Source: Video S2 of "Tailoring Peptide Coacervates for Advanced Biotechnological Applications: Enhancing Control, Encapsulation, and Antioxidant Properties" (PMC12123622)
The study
The authors made four short peptides (Trp-His-His-Trp with different end groups, so different net charges) and test how they form coacervates, which are dense peptide-rich droplets, either in salty solution or while a small drop of solution dries on a surface. There are no cells.

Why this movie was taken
It is part of the basic description of coacervates formed during evaporation at room temperature. It is a single-panel fluorescence microscopy view with a fluorescent dye mixed in. The matching still figure used pep1 (free amine and free carboxyl ends, 8 mM) in phosphate buffer, pH 7.4, 0.4 M NaCl, with rhodamine 110 chloride (80 mg/L); the movie probably used the same mix, but this is not stated. The round yellow-green objects are taken to be the coacervates, on a dark background; the red and green tints are not explained. No scale bar, clock or frame interval is given.

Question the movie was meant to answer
How do the coacervates behave over time as the solution evaporates, including their shape, their brightness and any contacts between neighbours?

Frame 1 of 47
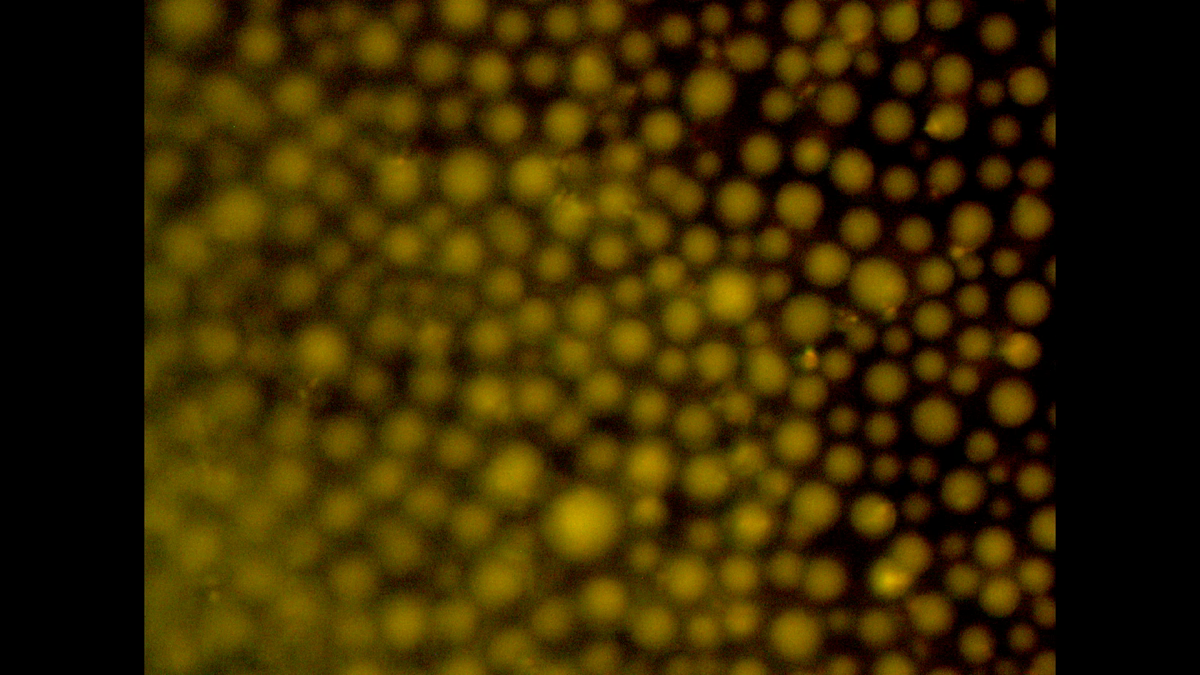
The solution has already split into two phases: many round, peptide-rich coacervates sit in a peptide-poor salt solution. The molecules are short Trp-His-His-Trp peptides, probably pep1. Near pH 7.4 most histidines should be uncharged, and salt screens the terminal charges, so Trp stacking, cation-π contacts and hydrogen bonding can probably hold the peptides together. Evaporation concentrates both peptide and salt, pushing the mixture further into the two-phase region. The dye, probably rhodamine 110, reports where it partitions, and its stronger signal inside the droplets shows that the dense phase takes it up.

The smooth, circular outlines fit liquid bodies rounded by interfacial tension, though only fusion and relaxation would demonstrate fluidity. Sizes vary widely, as expected if droplets nucleated at different times or some have already merged. Most remain separate, but a few pairs touch or overlap; one elongated pair could be early fusion or two droplets at different depths. Larger droplets often look brighter, which may reflect a longer light path rather than more dye. The haze on one side probably comes from out-of-focus droplets in deeper liquid. Small, irregular bright specks may be aggregates or dye particles. The movie now tests whether drying makes these droplets grow, merge, brighten or lose their shape.

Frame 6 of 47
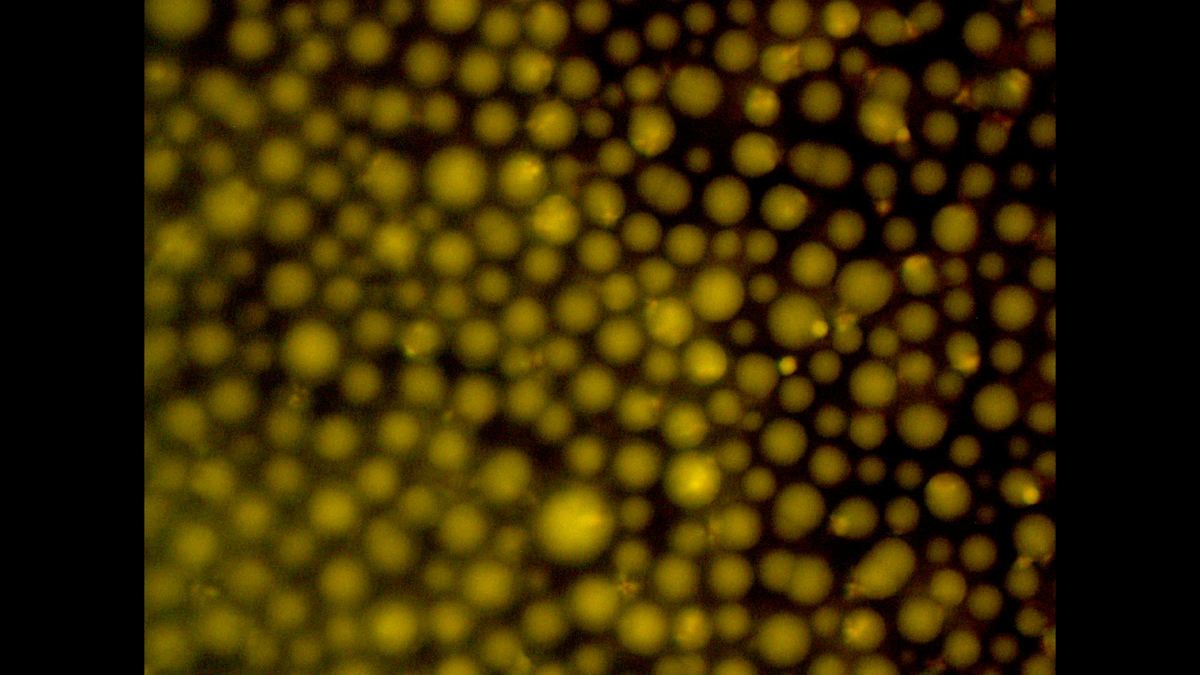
The coacervates are beginning to coalesce, the first direct evidence here that they behave as liquids. Toward the drop's clearer side, two touching droplets, one carrying a bright deposit, have become a smooth capsule, while nearby neighbours that were separate in the first frame have met and drawn into waisted doublets. The elongated pair noted earlier has become more compact, favouring fusion over chance overlap. Interfacial tension probably drives these mergers, lowering surface area as peptide from both droplets joins. The doublets keep their waists over several frames, so viscosity or adhesion to the surface may slow rounding; without a frame interval, neither can be measured.

The droplets are not fixed to the surface. They creep together toward the hazier side, hardly at all within the haze but by about a tenth of a droplet width per frame on the clearer side, so those behind close slowly on those ahead and some contacts form. Bright specks shift between droplets, and several now sit at droplet edges, possibly held at the interface. The hazy side sharpens in a single frame, so refocusing explains the apparent brightening better than thinning of the liquid.

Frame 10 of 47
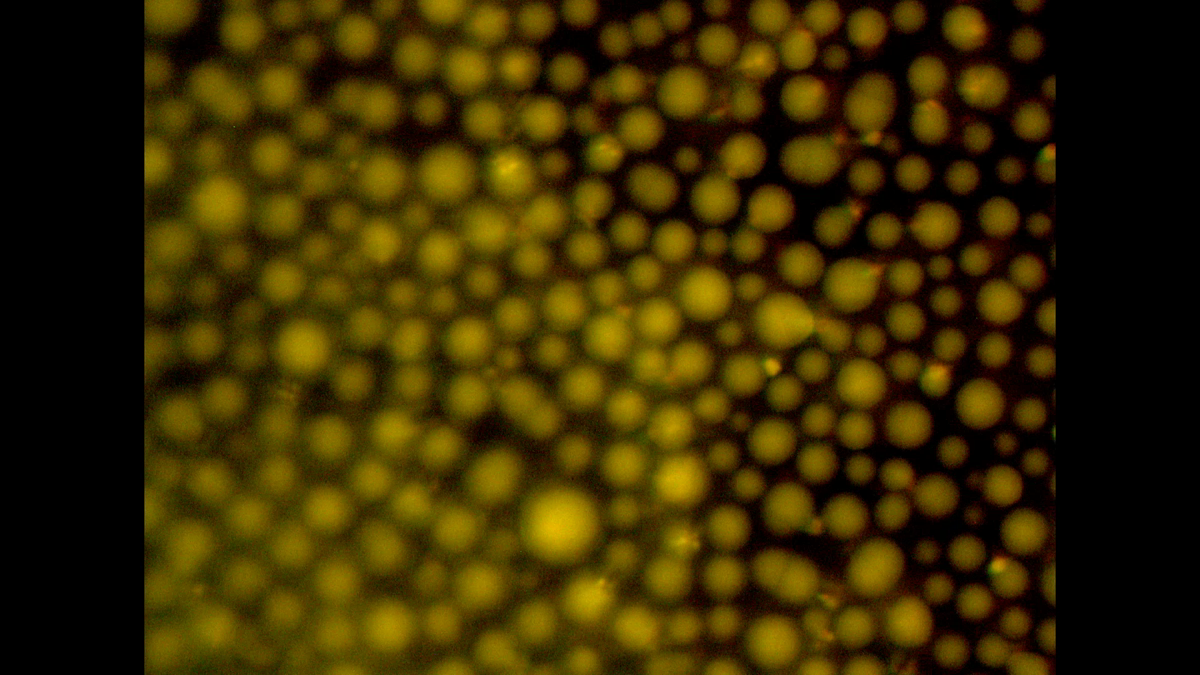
The joined coacervates are now rounding up, which strengthens the case that they are viscous liquids. On the clearer side, the waisted doublets fill in their necks and become ovals, and the earlier capsule shortens and widens. Interfacial tension is probably pulling peptide into the neck while viscosity, perhaps with surface drag, slows the return to a circle. One lower doublet still shows a seam, so its contents may not yet be continuous; a thin film of dilute phase could remain between the two halves.

A small bright body beside a large coacervate flattens into its edge, leaving a teardrop shape, probably as it is absorbed. Other specks leave one droplet and reappear on a neighbour, so they are mobile and only loosely held, perhaps carried by evaporation-driven flow. Several droplets dim as their bright patches disappear, so those patches probably reflected passing material rather than lasting dye enrichment. Unmerged droplets show no clear growth; over this interval, coarsening comes mainly from fusion.

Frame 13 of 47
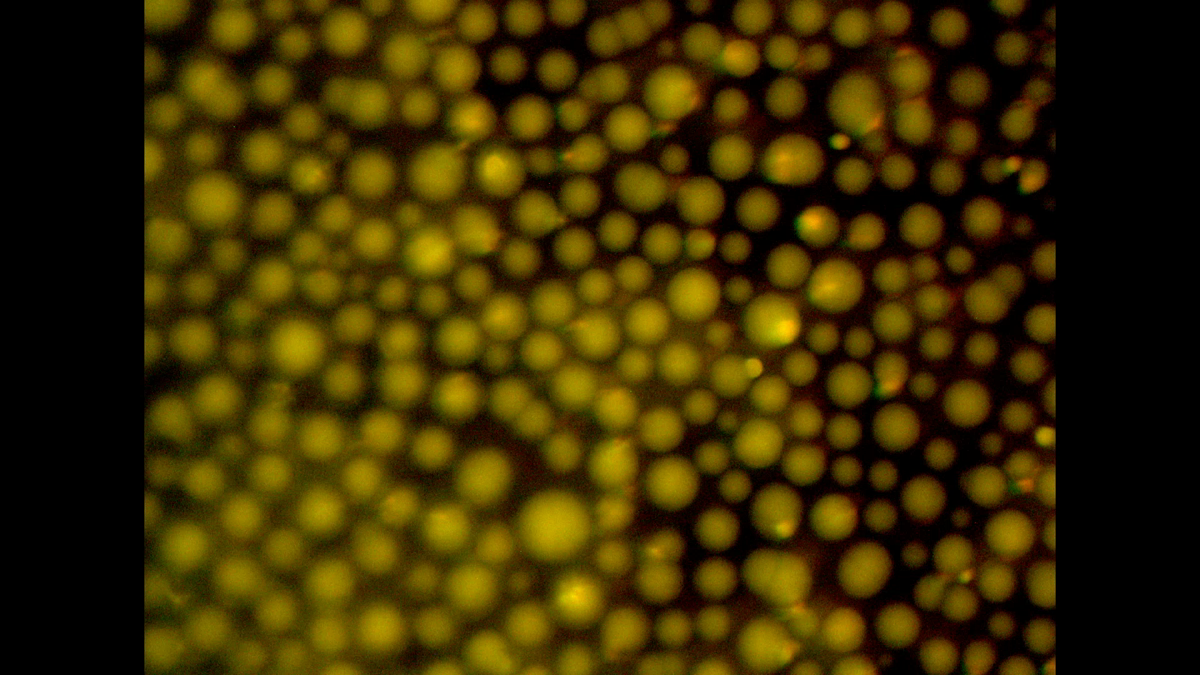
The lower doublet is contracting, but it has not clearly fused. It is shorter and plumper than before, as interfacial tension would make it, while a faint line and a notch still mark the join in the last frame, when stray light from passing material makes the pair look more continuous. A thinning film of dilute phase could still lie between the halves. Farther toward the clearer side the upper oval keeps rounding, so relaxation rates differ between pairs. A neighbouring pair on the hazier side stays distinct, and three small droplets at the field's edge draw close together without clearly merging.

Bright specks move mostly the same way, toward the hazier side. In two large coacervates, the bright patch crosses from one edge past the centre within a few frames, while the droplets barely shift. A shared direction favours flow in the drying liquid over random diffusion. The specks could pass through the droplets or above or below them, with the droplets acting as lenses. The former teardrop is now round with a bright patch inside its edge, but a second speck reached it from behind, so that patch need not be the bead it took in.

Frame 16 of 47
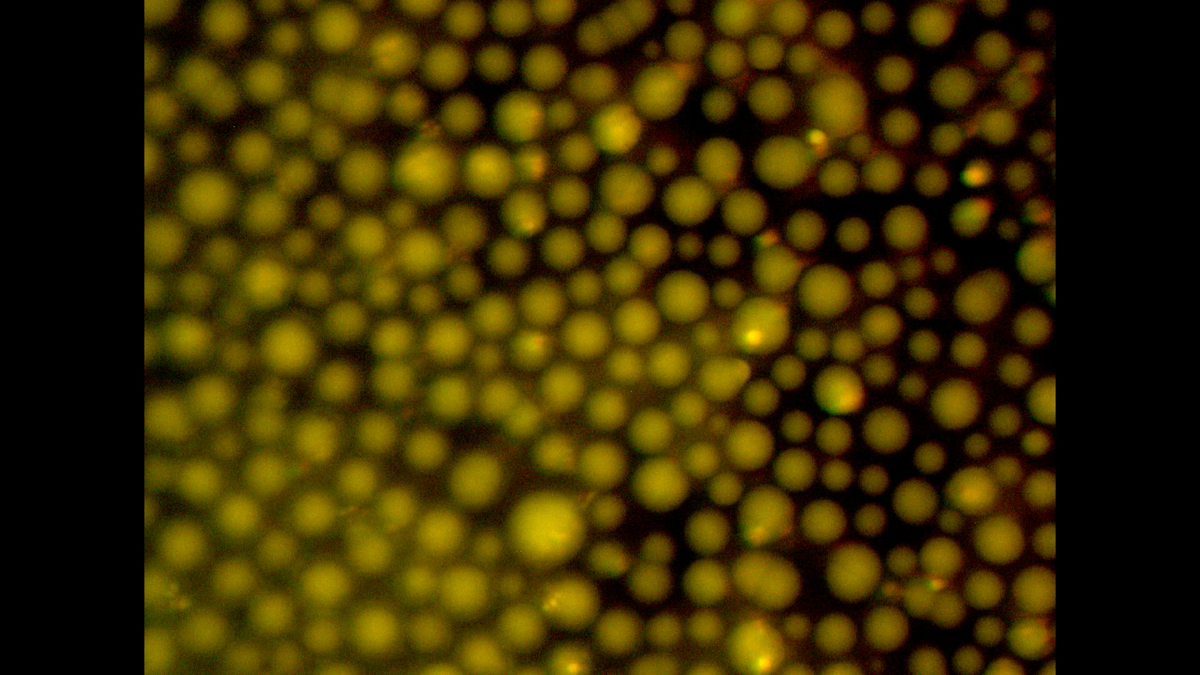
The coacervates keep coarsening by fusion, and joining is again faster than rounding. Near the edge on the clearer side, two overlapping droplets become a smooth capsule by the next frame, then only an egg shape by the last, probably because interfacial tension weakens as curvature evens out while viscosity or surface drag resists. Toward the centre, a small bright bead sinks into a larger coacervate and leaves a teardrop, showing a small dense body merging rather than just passing. Its brightness largely fades, perhaps as its dye spreads through the bigger droplet. The lower doublet remains lopsided with a faint seam.

Specks continue toward the hazier side; one crosses from a droplet to its neighbour and lights that one up. The coacervates drift the same way more slowly, farthest on the clearer side, so they are not firmly pinned. Evaporation-driven flow probably carries both.

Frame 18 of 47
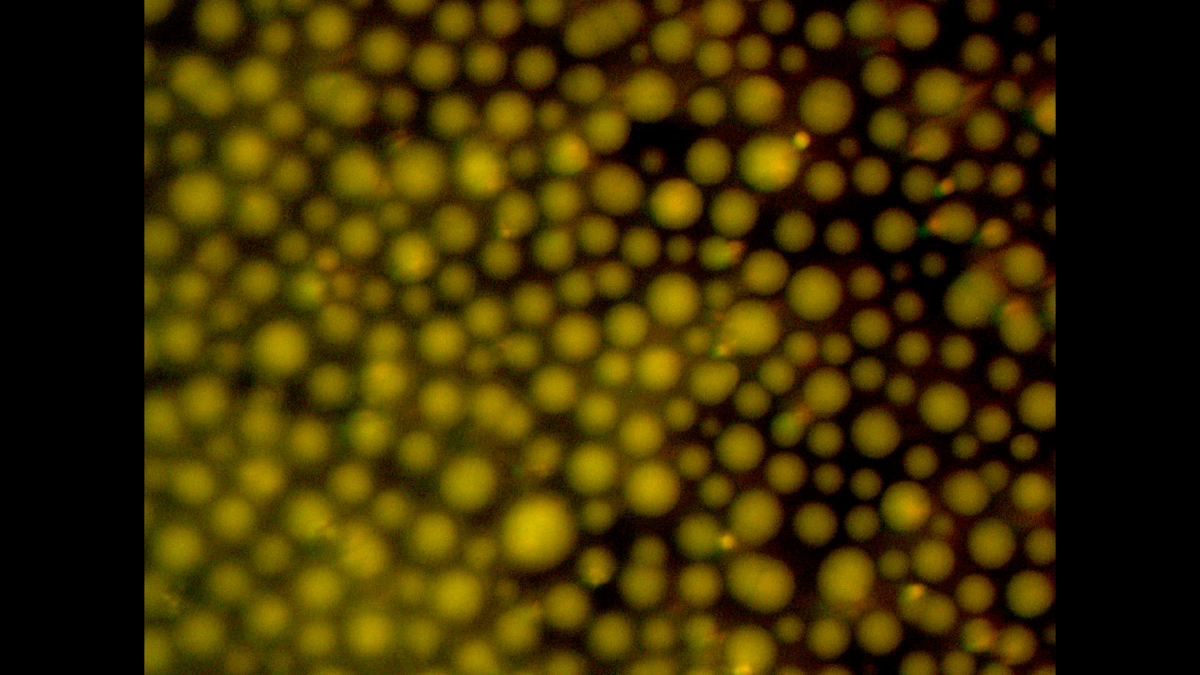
Interfacial tension keeps rounding the fused coacervates, and one has now finished. The large upper oval becomes nearly circular, and an oval neighbour also rounds up. The recent teardrop fills out into a bean shape, while the clearer-side egg changes little, so relaxation rates differ, perhaps with size, surface drag or time since contact. At the field's edge, the three crowded droplets now share one capsule-like outline crossed by faint seams. They are probably fusing in a row, with thin films of dilute phase not yet fully gone; the lower doublet keeps a similar seam.

Contact still does not guarantee fusion: a small bright bead stays at the edge of the newly rounded neighbour and drifts along with it. Elsewhere, flow carries specks across and out of coacervates, which then dim, supporting transient brightening rather than dye uptake. Split tints on fast specks probably reflect motion between colour exposures, not composition. Unmerged droplets still show no clear growth.

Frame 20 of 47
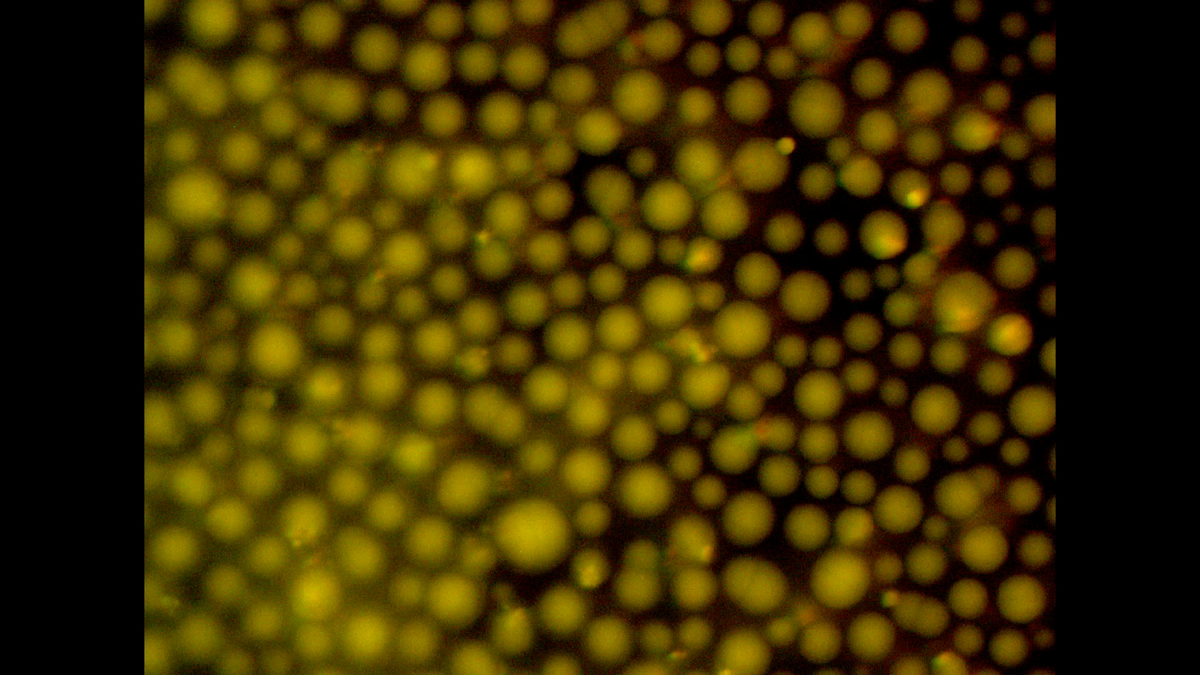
Interfacial tension keeps rounding the fused coacervates, though passing light hides some of them. Bright material crosses the clearer-side egg, first making it look round and then drawing out a point, so its true outline cannot be read here. Toward the centre, the bean fills out further, while a neighbour that had a speck on its rim now looks almost round. Other contacts relax slowly or not at all: the three-droplet capsule and the lower doublet keep their seams, so films of dilute phase, or adhesive contact without full merging, probably persist there.

The attached bead still has not been absorbed, even as the bright patch leaves its larger partner. The patch was passing material, whereas the bead is held at the interface. It came in as a speck, moving at about a third of a droplet width per frame, and has since slowed to its host's pace. Some specks are therefore caught by coacervates, and this one may be a small dense droplet waiting for its film to drain. On the clearer side, specks reach several coacervates from the far edge and light them up, moving toward the hazier side faster than the droplets drift. This fits continuing evaporation-driven flow. Unmerged droplets show no clear growth.

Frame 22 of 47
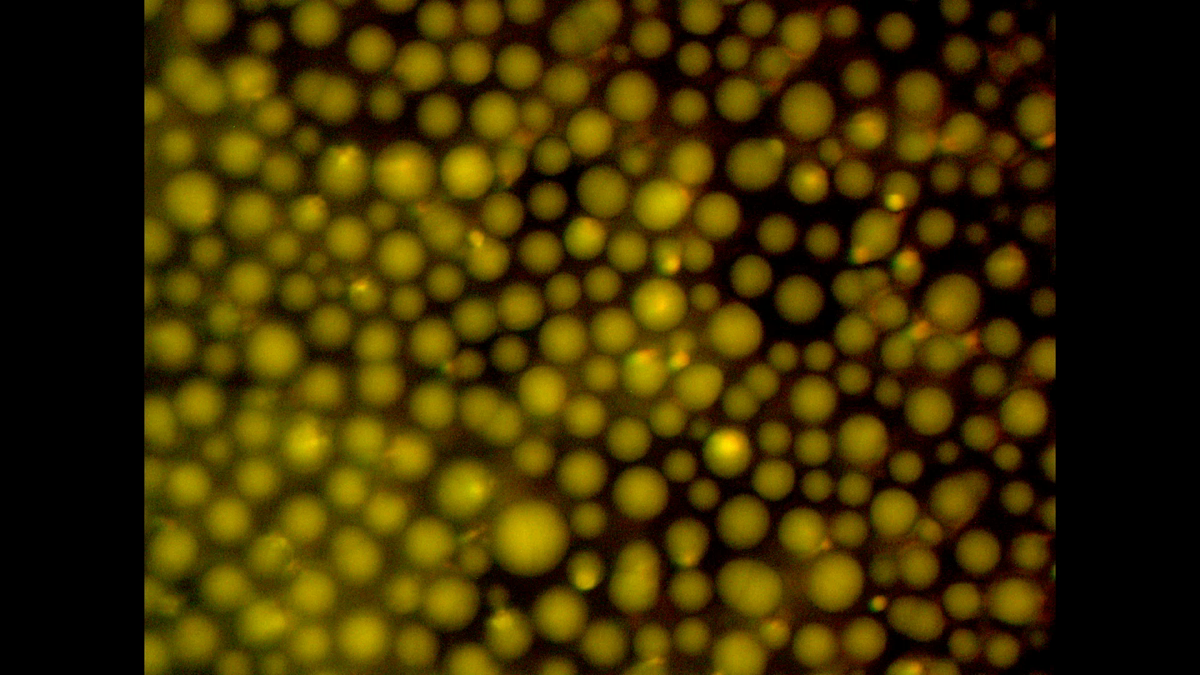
A small bright bead is starting to merge into its host, another way the dense phase coarsens. The bead at the rim of a large coacervate on the clearer side loses almost half its contrast and settles into the edge. The peptide film between them has probably thinned enough for their contents to mix, though a shift in focus could dim it a little. Nearer the field's edge, a waisted doublet fills its neck and becomes a lopsided oval within about two frames, as interfacial tension would pull peptide into the neck; its incomplete rounding again points to viscosity or surface drag.

Near the lower doublet, a small droplet and its larger neighbour look continuous in the last frame, but passing light brightens them both, so their gap may only be hidden. The older lower doublet and the three-droplet capsule still keep faint seams, so contact age alone does not decide the outcome.

Elsewhere, one large droplet looks like a teardrop while a bright patch exits, then regains a rounded outline. Teardrop shapes alone are therefore weak evidence of absorption: passing material can distort the outline physically or optically. Flow still carries specks toward the hazier side, lighting new droplets as others dim.

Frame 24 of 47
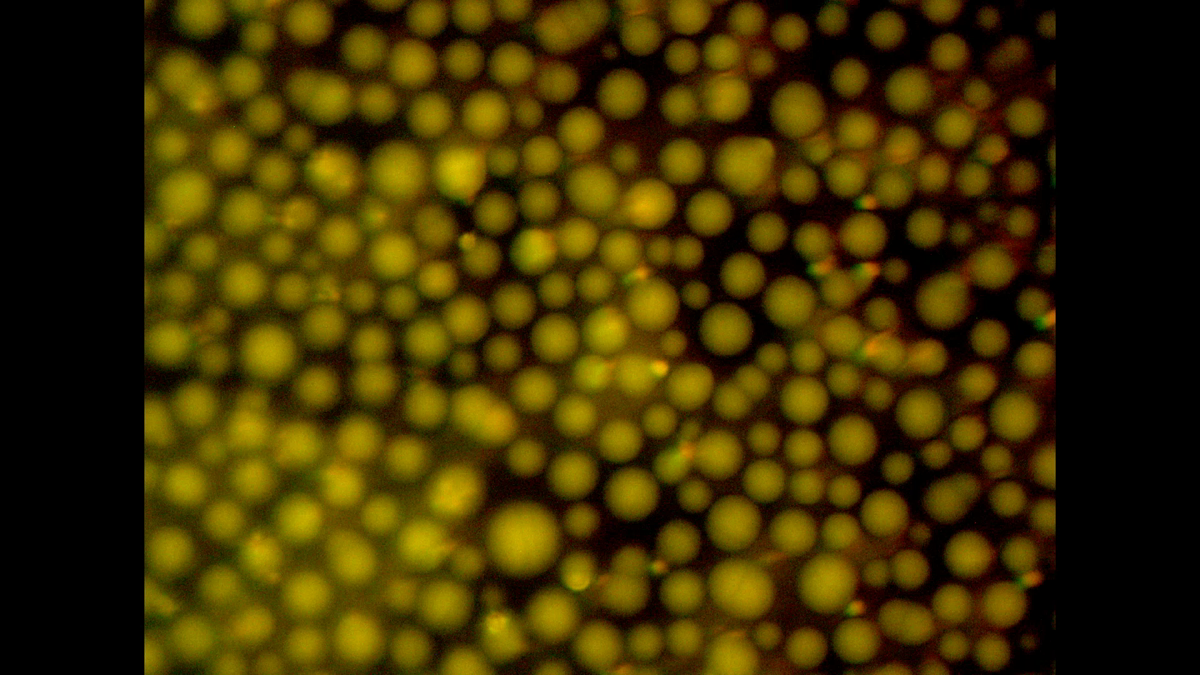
Flow through the drying liquid is still carrying bright material past the coacervates, and their response shows that some apparent shape changes are temporary. On the clearer side, a large droplet stretched between two bright specks turns round within a frame as the specks move off toward the hazier side. That is much faster than the doublets relax, so the stretch was probably optical blending or a brief contact rather than a merger. A brightly lit central droplet likewise dims as a speck leaves it and reaches the next one. Near the lower doublet, the small droplet and its larger neighbour are plainly two again once their light has gone.

True mergers do not reverse like this. The oval nearer the edge keeps its neck filled, although its two lobes can still be told apart. The lower doublet is now nearly circular with a faint seam. The clearer-side bead fades further and forms a blunt corner on its large partner, as expected if it is being absorbed gradually while interfacial tension smooths the join.

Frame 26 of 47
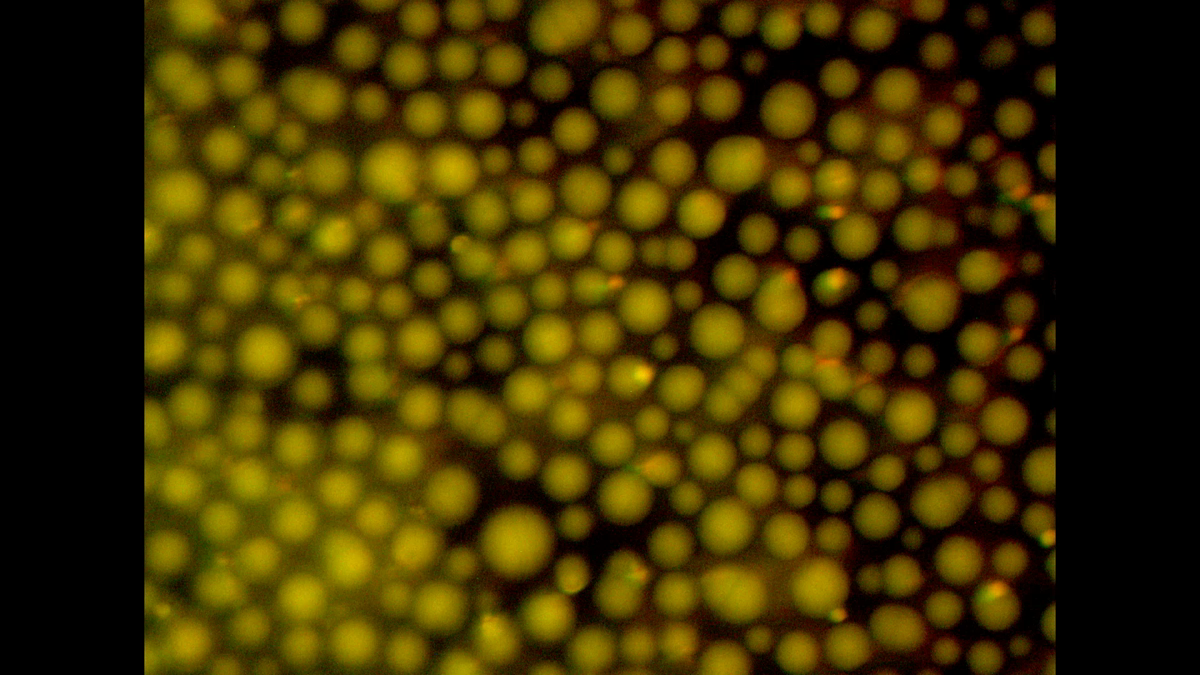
The coacervates are still coarsening by fusion, and some slow contacts now look further along. At the field's edge, the three-droplet capsule has shortened into a broader oval; its seams are faint and are hidden by brighter surroundings in the last frame, so its dilute-phase films may be thinning rather than gone. Two doublets on the clearer side also lose their waists and become ovals, including the one whose two lobes could still be told apart. The clearer-side bead's blunt corner softens into its large partner's outline as the bead's own brightness disappears, good evidence of gradual absorption driven by interfacial tension.

Flow still moves specks toward the hazier side faster than the coacervates drift. One slides onto a small droplet and lights it up; another reaches a large neighbour, which turns teardrop-shaped. Because similar distortions have reversed, this could be brief contact or optical overlap rather than merging. Several previously bright coacervates dim, and unmerged ones show no clear growth.

